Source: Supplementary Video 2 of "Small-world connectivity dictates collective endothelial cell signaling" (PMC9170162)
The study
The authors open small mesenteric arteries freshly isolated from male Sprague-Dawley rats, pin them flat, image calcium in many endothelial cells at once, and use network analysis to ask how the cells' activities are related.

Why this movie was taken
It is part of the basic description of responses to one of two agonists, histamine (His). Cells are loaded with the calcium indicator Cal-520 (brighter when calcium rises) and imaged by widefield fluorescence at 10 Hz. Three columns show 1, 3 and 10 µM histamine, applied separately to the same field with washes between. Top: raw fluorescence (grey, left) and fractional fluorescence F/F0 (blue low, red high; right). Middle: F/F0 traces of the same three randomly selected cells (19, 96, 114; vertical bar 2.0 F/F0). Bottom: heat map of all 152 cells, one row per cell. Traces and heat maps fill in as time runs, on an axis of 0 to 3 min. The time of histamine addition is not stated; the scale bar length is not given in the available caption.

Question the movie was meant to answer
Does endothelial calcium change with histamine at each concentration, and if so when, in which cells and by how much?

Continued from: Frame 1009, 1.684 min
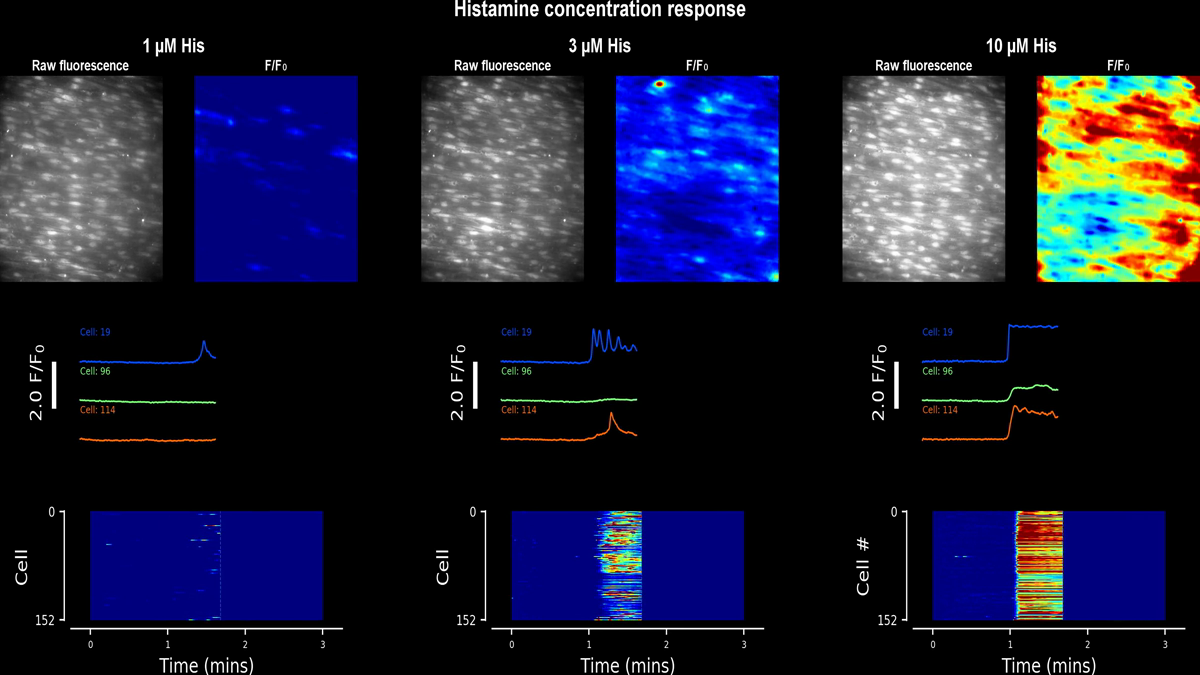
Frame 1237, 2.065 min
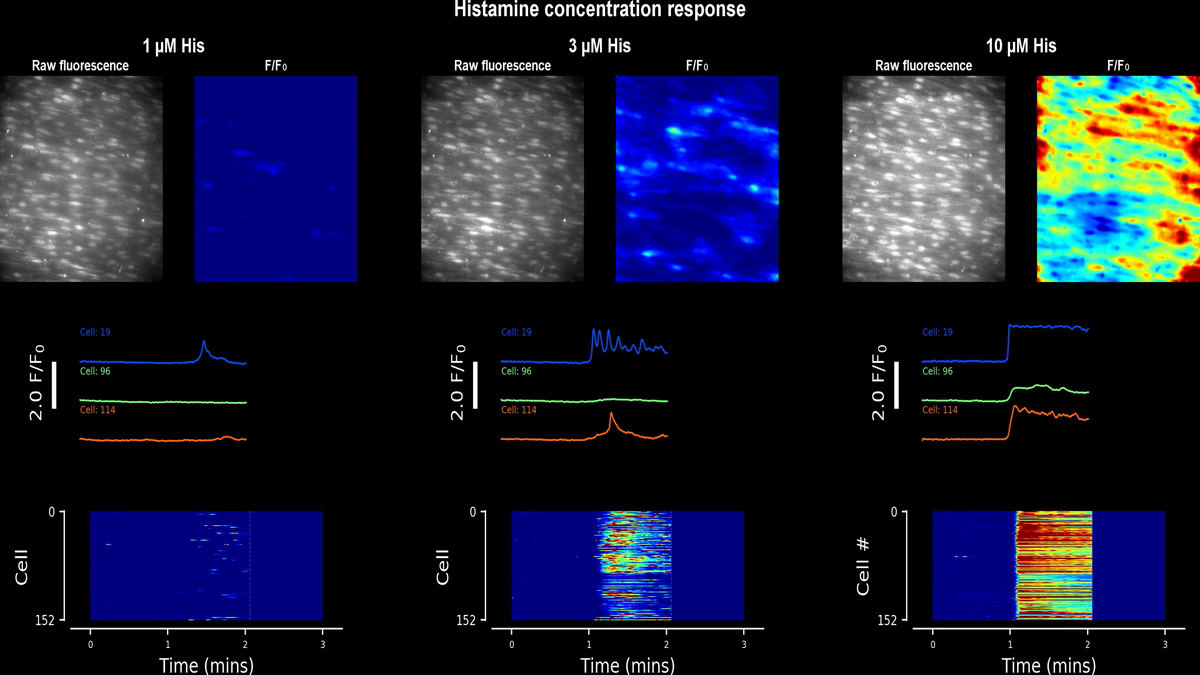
The endothelium is winding down at all three doses, though each keeps its own pattern. At 3 µM, the broad shared rise keeps fading and leaves separate cells flaring out of step: the brightest cell at 1.68 min is much dimmer by 1.75, when others peak. Cell 19 fires a rebound of about 1 F/F0 near 1.75 min, larger than the two peaks before it, before subsiding to roughly 0.4. This weakens my suggestion of steady store depletion; varying IP3 or refilling between releases fits better. Cell 114 makes a small second rise.

At 10 µM, the low core spreads as release and entry fall further behind removal, probably with some receptor desensitization. Cell 19's plateau starts to break, with shallow dips to roughly 1.3–1.4 near 1.85 and 2.04 min. The second comes as its brightest part falls clear of the top of the recorded range, so earlier ripples could have been flattened. Cell 114 drifts to about 0.85 and 96 to about 0.35.

At 1 µM, scattered brief firing becomes sparser and fainter. Cell 114 makes only a slight, late rise near 1.82 min, so its response, like that of 19, is later and smaller at lower dose.

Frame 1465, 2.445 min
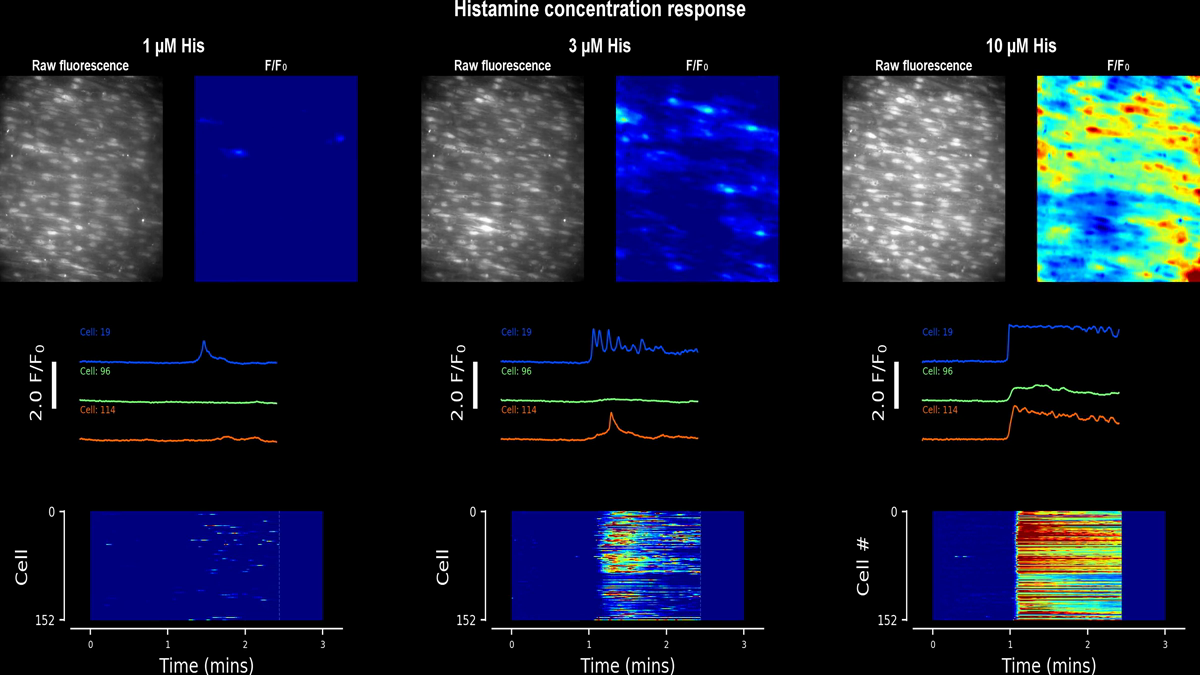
At 10 µM, the most strongly driven cells are slipping from sustained calcium into oscillation as the sheet-wide response declines. Cell 19, nearly flat for about a minute, now dips repeatedly and more deeply, to about 1.3 F/F0 above rest near 2.18 and 2.26 min and about 1.05 near 2.40, recovering to 1.4–1.45 each time. It oscillated at 3 µM, so effective IP3 has probably fallen toward the range where release and inhibition alternate, through receptor desensitization or IP3 breakdown. Cell 114 ripples near 0.7–1.0, and strong calcium now remains mostly in separate cells.

At 3 µM, cell 19's spikes dwindle to ripples on a floor near 0.4–0.5, perhaps maintained by calcium entry. Cell 114's second rise subsides. Clusters in the responsive half flare again. One long, thin streak fires near 2.27–2.40 min in the quieter half: the rise starts at one end, runs its length within about 3 s and fades first where it began. This looks like a calcium wave through one or two slender cells, so that region remains excitable.

At 1 µM, the sheet gives a second, loose burst: about a dozen separate cells fire between roughly 2.15 and 2.30 min, several at sites active earlier. Cell 114 makes a second slight rise near 2.16 min. Low drive therefore still brings some cells back to threshold after a pause.

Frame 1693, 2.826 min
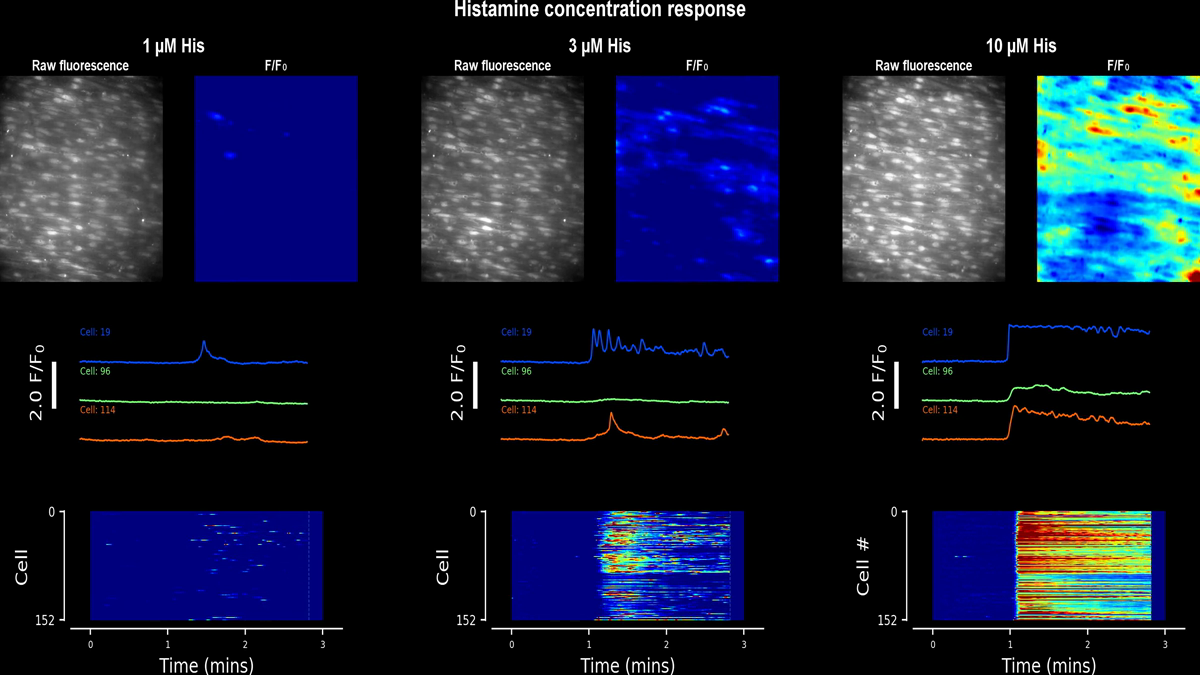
At 3 µM, the endothelium keeps releasing calcium in intermittent bursts even though its shared rise has mostly gone. Activity in the responsive half thins by about 2.6 min, then several neighbouring and separate cells flare between about 2.68 and 2.76 and dim within a few seconds. Cell 19, reduced to ripples, fires again to roughly 0.85 F/F0 above rest near 2.52 min; cell 114 makes a third rise of about 0.5 near 2.76. Stores therefore remain releasable, and lengthening gaps probably reflect weaker IP3 drive needing longer to reach threshold.

At 10 µM, calcium still declines slowly around the low core, with strong signal confined to fewer cells and small groups. Cell 19's dips shrink to ripples on a level that slides from about 1.4 to 1.2, so my reading of a slip into oscillation was too strong: release or entry still sustains most of its plateau. Cell 114 eases to about 0.65; 96 stays near 0.3–0.4.

At 1 µM, single cells still flicker in turn while all three traced cells rest. Dose therefore changes recruitment, size and duration together.

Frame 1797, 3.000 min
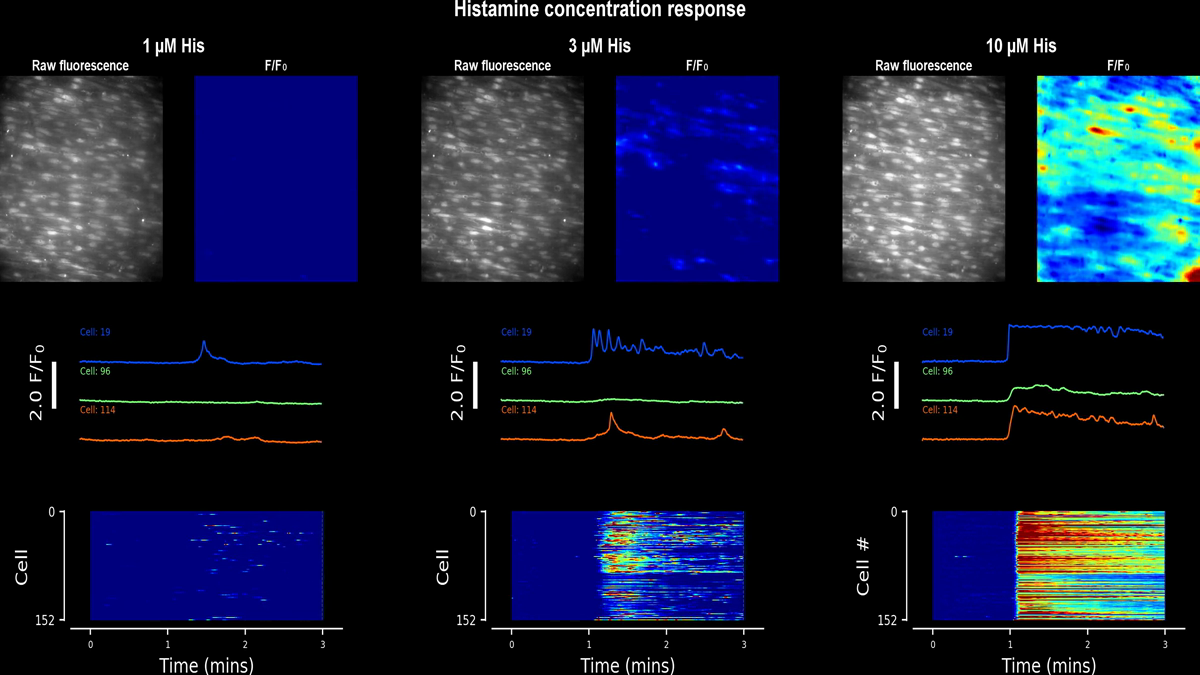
At 1 µM, the endothelium returns to rest by the end of the recording: nearly all firing stops by about 2.9 min, leaving one faint flicker near 2.97, and all three traced cells lie near baseline.

At 3 µM, active cells keep changing out of step. One bright group fades after 2.86 min, another cell flares near 2.91, and a third stays strong from about 2.94 to 2.97 before dimming, so each burst is ended within seconds, probably by receptor inhibition and calcium removal. Cell 114 falls back to rest, and cell 19 sinks to about 0.2 F/F0, so any entry that held its earlier floor near 0.4–0.5 is weakening.

At 10 µM, the sheet stays raised, weakest in the same core. Cell 114 fires a brief spike near 2.87 min, about 0.35 above its falling plateau: as sustained drive wanes, discrete release can reappear. Cell 19 now sags to about 1.0, so its plateau is also eroding.

Higher histamine thus recruits more cells, raises calcium further and delays recovery, with sensitivity varying by cell and region.

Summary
The arterial endothelium reads histamine as a heterogeneous, presumably coupled sheet. In other endothelium, H1 receptors raise IP3, which releases stored calcium; entry can sustain the rise, while reuptake and extrusion end it. For the first minute all three runs were near rest, with brief, probably spontaneous single-cell events, some repeated in the same cell. At 10 µM, scattered cells fired from about 1.02 min and nearly the whole sheet responded by 1.19; calcium then declined slowly and was still raised at 3.0 min. At 3 µM, cells began rising at about 1.06 min. Their uneven response peaked out of step, and by 3.0 min only scattered cells and groups remained active. At 1 µM, sparse cells fired briefly, mainly from about 1.3 to 2.4 min with looser bursts near 1.6 and 2.2, and the sheet was essentially at rest by the end. Cell 19 shows the progression: one slow transient, repeated spikes, then a plateau. Higher dose therefore recruited more cells, raised calcium further and prolonged it.

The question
Endothelial calcium changes with histamine, clearly at 3 and 10 µM and sparsely at 1 µM. About a fifth of heat-map rows rise at some point after 1 min at 1 µM, about 95% at 3 µM and all at 10 µM. The 1.069 and 1.189 min frames show onset and recruitment; 2.065 and 3.000 min show duration. Peak rises above rest at 1, 3 and 10 µM were about 0.9, 1.4 and 1.5 F/F0 in cell 19; 0.15, 1.1 and 1.4 in cell 114; and none, 0.1 and 0.7 in cell 96. The movie answers the question well for this field, but only partly for true latency and threshold: addition is unmarked, no vehicle run is shown, background firing blurs the 1 µM response, and partial clipping may trim cell 19's maximum.

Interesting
1. One region responds weakly at 3 µM and loses calcium first at 10 µM, and a block of heat-map rows is similarly weak. It is brighter at rest, which lowers F/F0, but its absolute rise at 3 µM is also about half that of the responsive half. It could have fewer receptors or faster calcium removal; for acetylcholine, sensitive clusters do hold more receptor (PMC4836367). The pattern is clear, its cause uncertain; uneven histamine delivery is possible. Reverse the flow, release caged IP3 uniformly and map H1 receptors.

2. The 1 µM ring comes from an unusually bright cell in that weak region that had already fired at 0.51 min, fires again weakly near 2.13, and stays quiet early at 3 µM. It is therefore probably a spontaneously active cell rather than an early histamine responder, and its dark centre may be clipping. Confidence is moderate. Repeat 1 µM and vehicle runs, with and without an H1 blocker.

3. Cell 19 changes from spikes to a plateau with dose, and nearby cells at 3 µM peak out of step. Calcium release may stay largely cell-autonomous despite presumed coupling. Confidence is moderate: only the brightest few percent of the area around cell 19 nears the recorded ceiling, so the plateau is probably real, but small oscillations before 2.0 min could be flattened. Use lower exposure or a lower-affinity indicator, remove external calcium, and block gap junctions.

